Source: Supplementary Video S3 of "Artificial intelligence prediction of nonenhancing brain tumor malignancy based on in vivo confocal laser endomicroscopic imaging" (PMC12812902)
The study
The authors use image sequences from a handheld confocal laser endomicroscope, taken during surgery on patients whose brain tumors did not enhance on MRI. They test whether computer models can sort the sequences into low or high tumor grade, using single frames or whole sequences.

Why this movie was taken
It is one of three example sequences, from one patient with an astrocytoma (IDH mutant). The probe touches the tissue surface. Patients received intravenous fluorescein sodium (5 mg/kg) shortly before imaging. The dye leaks from vessels and stays outside cells, so the extracellular background is bright and cells are dark silhouettes. Single grayscale panel, 16 frames. The system makes about one image every 1.3 s, but the timing of this file is not stated, nor are scale or which of two instruments was used. Probe or brain movement and red blood cells can cause artifacts.

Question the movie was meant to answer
What do the density, size, shape and arrangement of cells and the background look like, and how do they vary from frame to frame, as evidence for judging tumor grade?

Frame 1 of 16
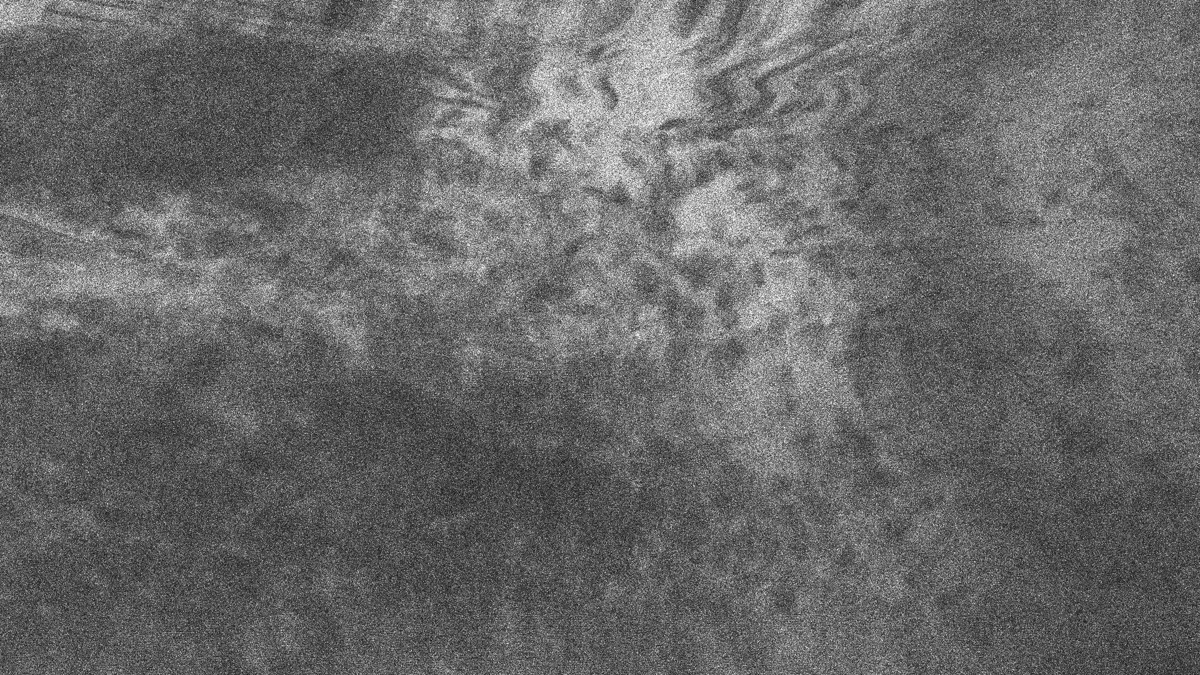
An IDH-mutant astrocytoma is a diffuse glioma: tumor cells carrying the mutant enzyme, which makes 2-hydroxyglutarate, infiltrate among neurons, glia and their processes instead of forming a discrete mass. In nonenhancing tumors the blood-brain barrier usually stays tight enough to hold back gadolinium, so the fluorescein here probably escapes through mildly leaky vessels, surgically injured ones, or both. Intact membranes largely exclude the dye, so it fills the matrix and interstitial fluid and leaves cell bodies as dark silhouettes. The sequence samples how crowded, variable and ordered those cells are, as clues to grade, on a scale of seconds, too short for growth or migration.

At the start, the tissue holds dye unevenly. In the upper central region the interstitium is well filled, and it outlines many small, dark, round to elongated profiles, irregularly spaced and locally clustered; most are probably cell bodies, though some could be red cells. The wavy streaks beside them are more likely probe or brain motion than fiber tracts. Elsewhere the background is dim, and in the close-up almost no cell can be outlined with confidence. That could mean little dye, dense tissue, blood or poor probe contact, so low cellularity cannot be inferred there, nor grade from this frame alone.

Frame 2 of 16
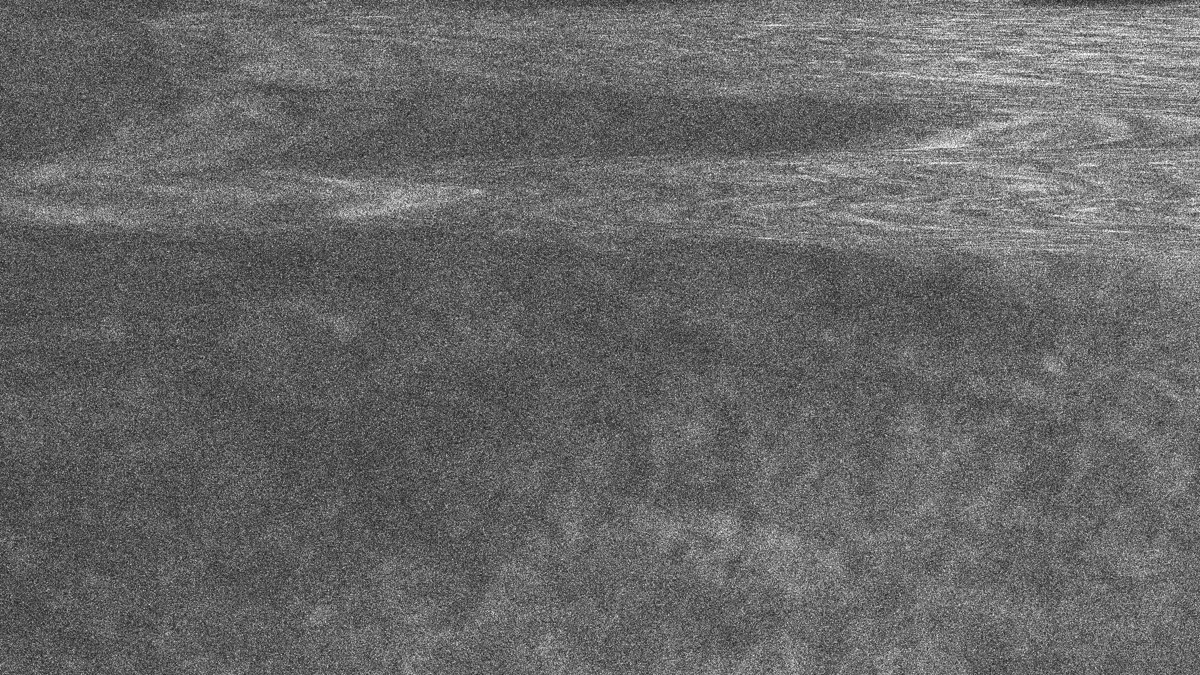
The tissue under the probe has probably been sheared or replaced by a neighbouring site or depth. The crowded cell silhouettes in the upper central region are gone within one frame, and neither cell loss nor dye clearance would plausibly erase them so fast. Soft brain moves with each heartbeat and breath, and a hand-held probe slides easily over it. The dye-filled interstitium across the upper third is now drawn into long streaks that bend back on themselves, which supports the earlier reading of motion rather than fiber tracts.

Below that band the tissue looks less distorted. Its extracellular dye is dim and patchy, somewhat stronger toward the lower centre and right, but no cell bodies have clear borders. Uneven leakage, a different depth or poor contact could each explain this. The interval therefore shows sampling variation, not a measurable change in cellularity, and adds little evidence about grade.

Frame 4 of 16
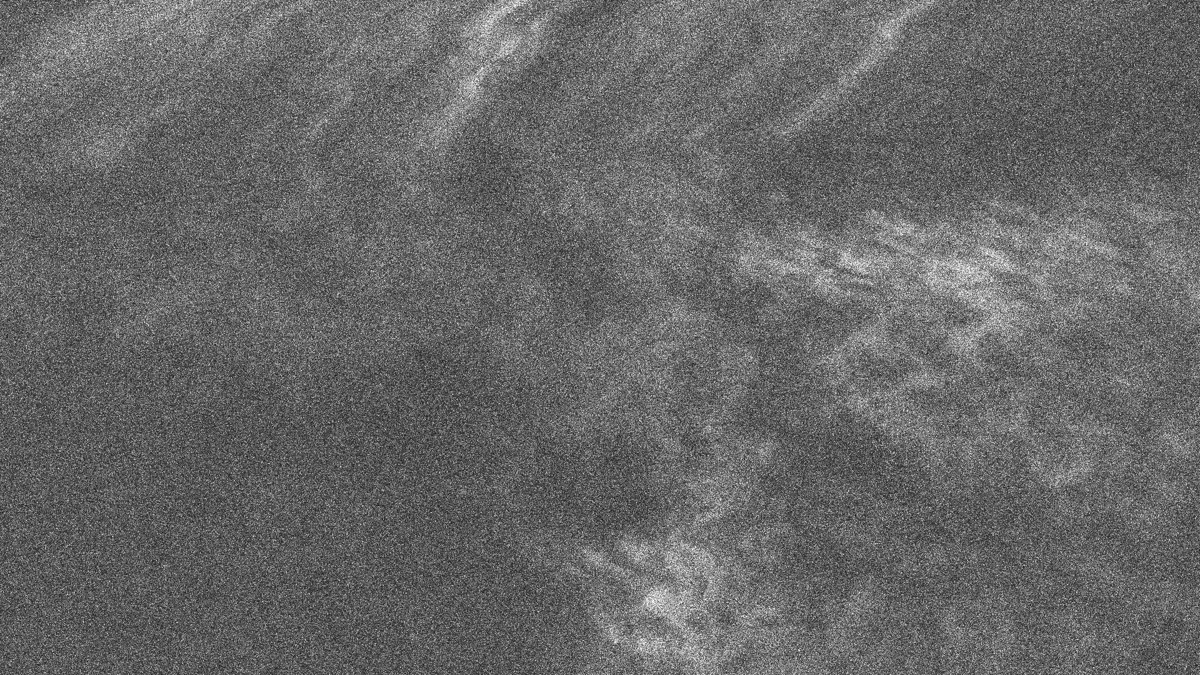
The tissue is still being dragged under the probe, and the shear smears most of its cells. The banded dye pattern from the previous interval first reappears about two-fifths of the field height farther down, so at least some of the same tissue probably remains in view, though stretched bands match only loosely. The stretch direction then changes from across the field, to along it, to oblique within two frames. Fixed fiber tracts would not reorient that way, so the two bright oblique strands at the top are probably smeared dye-filled matrix, though a small vessel or process cannot be excluded.

In the intermediate frame, dye-filled interstitium at the upper right briefly outlines scattered dark profiles, some rounded and one tall oval. They are probably cell bodies or red cells, with motion likely lengthening the oval.

As the shear eases, dye is concentrated in two patches, right of centre and at the lower centre, joined by a fainter band. Within them, short strands surround small, dark, mostly elongated gaps that could be cells, processes or red cells; residual motion may exaggerate their length. The lower left stays dim and featureless. Local leakage, blood or uneven contact could explain this contrast, so the patches hint at crowded, irregular tissue but give no reliable cell density or grade.

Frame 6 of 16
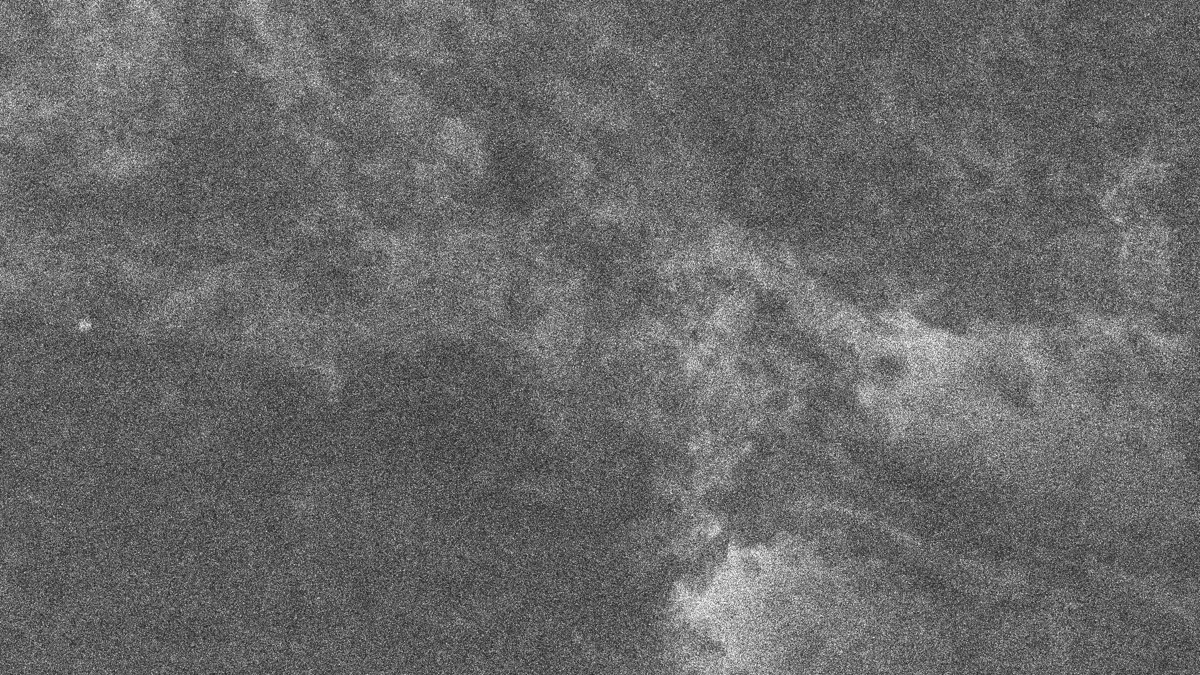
The tissue appears to lose and then regain good optical contact with the probe. Partway through one scan its dye signal drops abruptly near the top, and below that step almost all contrast is lost; both return in the next frame. Overall displayed brightness hardly changes while the image becomes grainier, which fits automatic brightness compensation for a weak signal. Clearance and fresh leakage of fluorescein would be unlikely to alternate that quickly.

With less shear, the extracellular dye forms broader, smoother pools right of centre and at the lower centre. The right-hand pool surrounds a distinct dark oval and a vaguer one beside it, probably dye-excluding cell bodies, though a small vessel or red cells remain possible. The short strands seen there earlier were therefore probably exaggerated by motion. A thin curved line between the pools could be a process, a capillary or residual smear.

The two pools and the dim lower left keep roughly their places across the loss of contrast, so the probe is probably still on the same patch, although a contact or blood-film pattern could travel with it. Cell spacing looks uneven, but too few outlines are clear to judge grade.

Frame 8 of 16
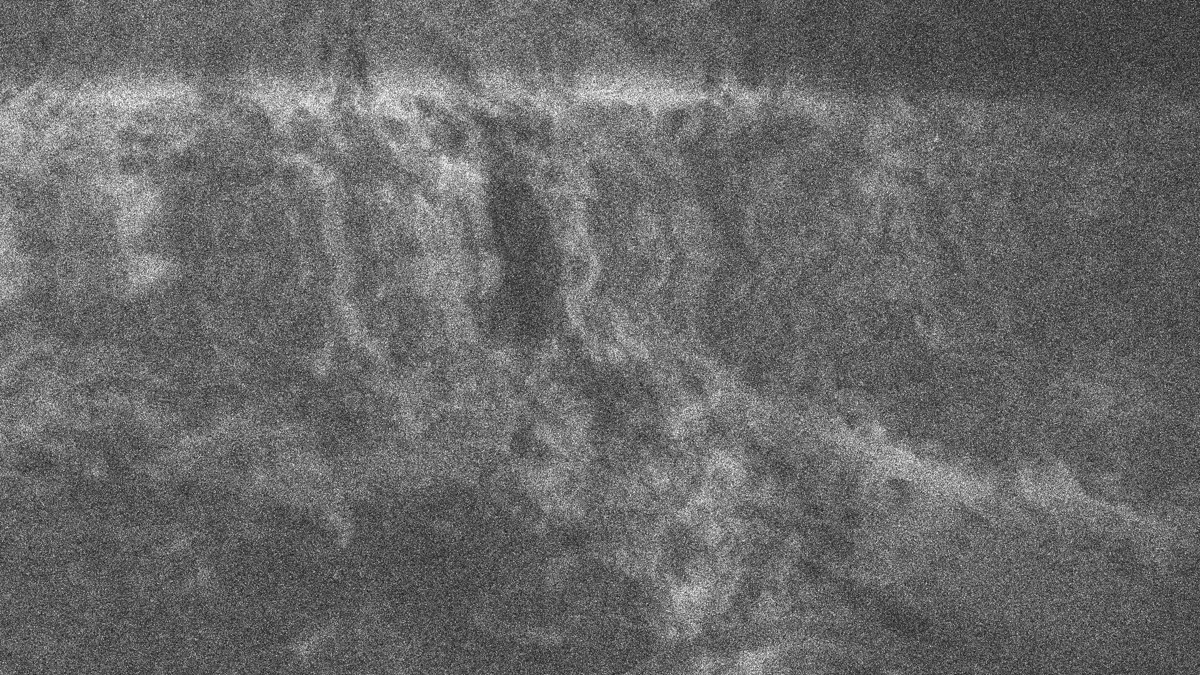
The same patch of tissue stays under the probe, first almost still, then pulled abruptly past it. Through the next frame the dye pools and gaps barely move. Then the dim lower-left border and the right-hand pool shift downward together by about a fifth of the field height, as a piece of soft brain would in one slip or pulsation. The dim zone travels too, so it belongs to the tissue or a film of blood on it, not a fixed contact fault in the probe.

The upper central dark gap becomes a tall slot because the tissue moved while being scanned: tissue near the top of the scan has shifted only about a third as far as tissue below it, which stretches whatever lies between. It is not an enlarged cell or vessel. The abrupt bright band above it probably reflects a brief change in contact or depth rather than fresh leakage. Just beneath it, dye outlines several small, rounded dark profiles, probably cell bodies, though red cells remain possible. A dark spot now lies where the right-hand oval should have been carried, but the oval was indistinct in the intervening frame, so its identity is only probable. Spacing still looks uneven, but stretching makes size, shape and density unreliable for grading.

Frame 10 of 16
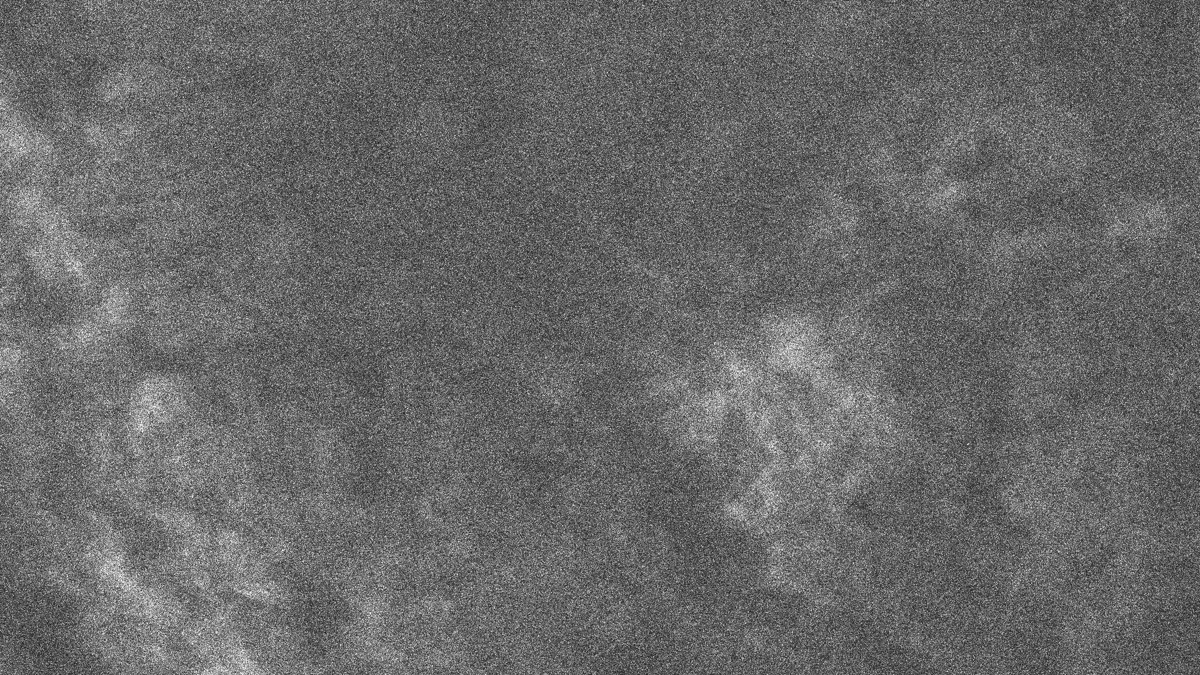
The tissue briefly settles and shows its cells most clearly since the first frame, then is lost to a slip or a change in depth or contact. In the steadier frame, the same patch remains under the probe: the tall dark slot shrinks to a compact gap in the same place, confirming that motion had stretched it. Around and above it, dye-filled interstitium forms a fine mesh around many small, closely spaced, rounded to irregular dark profiles. They are probably tumor and glial cell bodies, though red cells could contribute. They crowd the upper left and centre, while neighbouring dim areas show few outlines, so cell visibility, and possibly density, varies locally.

By the current frame the mesh and the gap are gone. Dye remains mainly in blurred patches right of centre and along the left side, which cannot be matched confidently to the earlier pools. Cells could not disperse that fast. The crowding therefore comes from one brief view: it hints at raised cellularity but does not settle grade.

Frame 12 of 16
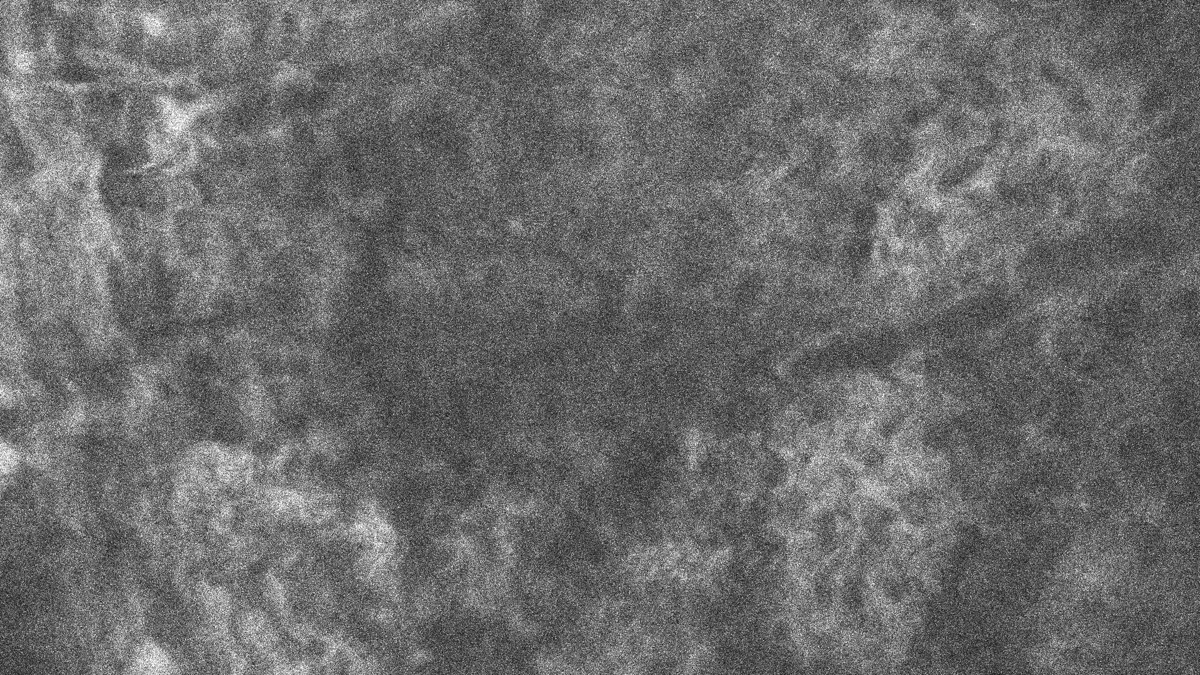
The tissue comes back into good optical contact with the probe, or into a better depth, and the same patch can be followed throughout. The rounded dye pool at lower left and the pool right of centre first drift rightward together, still blurred, then move downward as they sharpen. Contrast between dye and dark gaps and fine detail rise together within one frame, while overall displayed brightness hardly changes; contact or depth explains this better than fresh leakage.

Inside the right-hand pool and the patch above it, dye-filled interstitium now forms an irregular mesh around small, closely spaced dark gaps, probably tumor and glial cell bodies, though processes or red cells could contribute. This second crowded view modestly strengthens the hint of raised cellularity, but the dim centre still shows few outlines. The dark oblique band between the two patches may be a small vessel filled with red cells, a process bundle or a tissue crease. The bright branched node at upper left is more likely dye in matrix than an astrocyte, since intact glioma cells largely exclude dye (PMC12066426). Vertical stretching nearby still makes cell shape unreliable for grading.

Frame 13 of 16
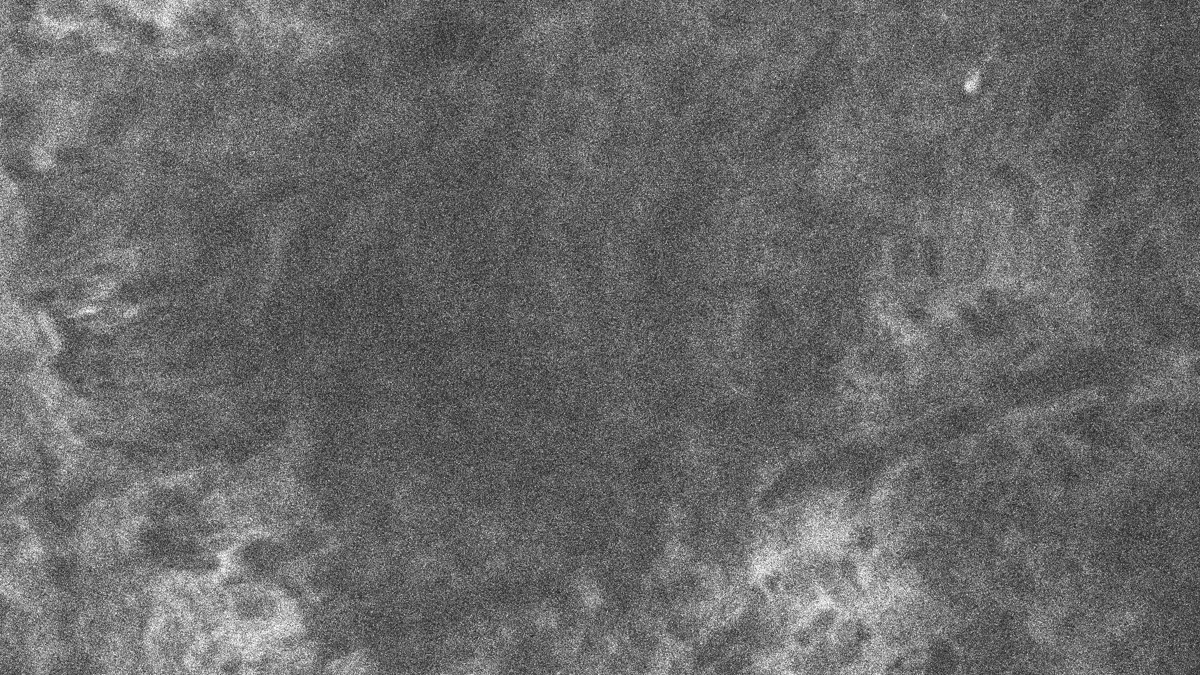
The same patch of tissue slides farther down under the probe, bending little on its right side. The oblique dark band, the right-hand dye pool below it and the patch above it travel together, and the band keeps its slant. It is therefore probably a real structure rather than motion smear, though a red-cell-filled vessel, a process bundle and a crease all remain possible.

Within the right-hand pool, dye-filled interstitium now outlines small dark gaps more crisply, probably cell bodies. At lower left, broader dark ovals flank a bright junction of dye. These could be larger cells, clusters or vessels in section, so they hint at varied size without proving nuclear or cellular atypia. The wide centre stays dim with almost no outlines, and poor contact or a blood film could hide cells there.

The compact bright body with a faint tail at upper right might be a dye-filled vessel segment or a damaged cell that let dye in. Crowding still looks patchy, and grade stays open.

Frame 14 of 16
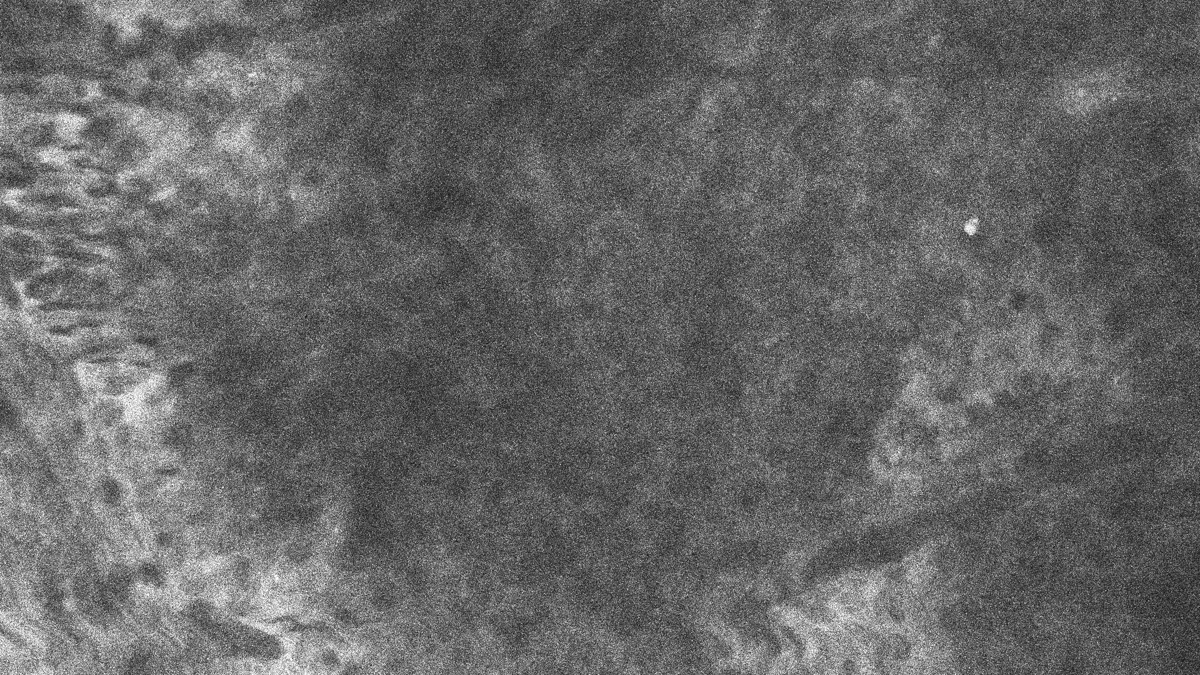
The tissue keeps slipping downward under the probe, and dye along the left side now reveals the densest group of cell-sized silhouettes in this stretch. At right, the oblique dark band and the patch above it shift down by nearly the same amount, but the compact bright body higher up moves almost twice as far. The tissue between has therefore been foreshortened, by motion during the scan or by real compression, and the body itself looks shorter. Its tail is gone, but under such distortion that is weak evidence, so a vessel segment, a dye-permeable damaged cell or debris all remain possible. A faint haloed speck appears beyond it at upper right.

At upper left, closely packed dark profiles grade from rounded to flattened toward the edge, where they are about 1.7 times as wide as tall; those farther in at similar levels stay near round. Row-by-row motion should flatten both groups, so a local cause is likely: red cells drifting in dye-filled fluid, tissue squeezing, edge distortion or truly elongated cells. In the companion sequence from a multinodular and vacuolating neuronal tumor, loose dark bodies in smooth dye-filled fluid, probably red cells, show a similar gradation. The dark rod at lower left may be a vessel or process. This third crowded view therefore adds only weakly to the hint of raised, patchy cellularity, and grade stays open.

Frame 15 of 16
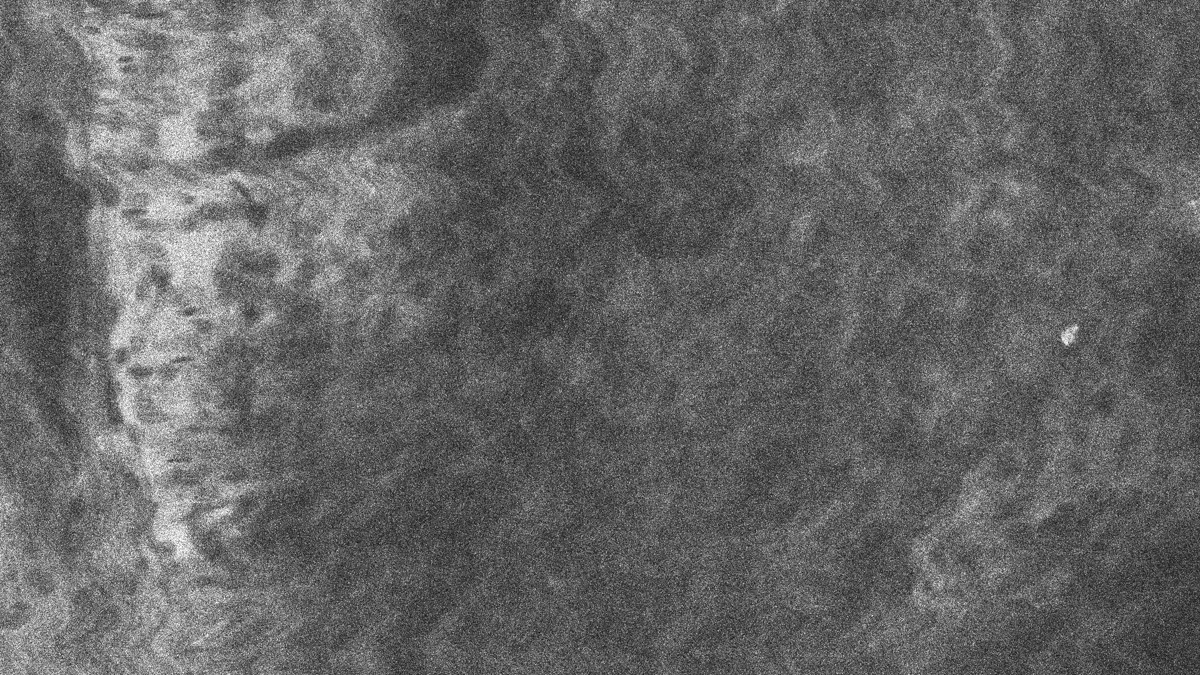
The tissue keeps sliding down and now also rightward under the probe, bringing new tissue in from the upper left. The compact bright body moves about twice as far right as the dye patch below it. Matching ripples in the dye across the field suggest side-to-side trembling during the scan, so that difference need not mean real tissue shear.

Along the left, a smooth bright dye pool holds dark profiles ranging from small slivers to larger irregular blots. They could be single tumor or glial cells, clusters or processes, but red cells loose in dye-filled fluid could look much the same. They are more widely spaced than the flattened profiles seen a frame earlier, although much of that patch should have been carried into view here. That group's apparent crowding therefore probably depended partly on depth or motion.

The slanting dark band near the top was just entering at the upper margin a frame earlier and has moved with the tissue, so it is probably a real structure: a vessel, a crease or a blood-filled cleft. The sharply bordered dark strip at far left could be any of these too. Cellularity still looks patchy, and grade remains open.

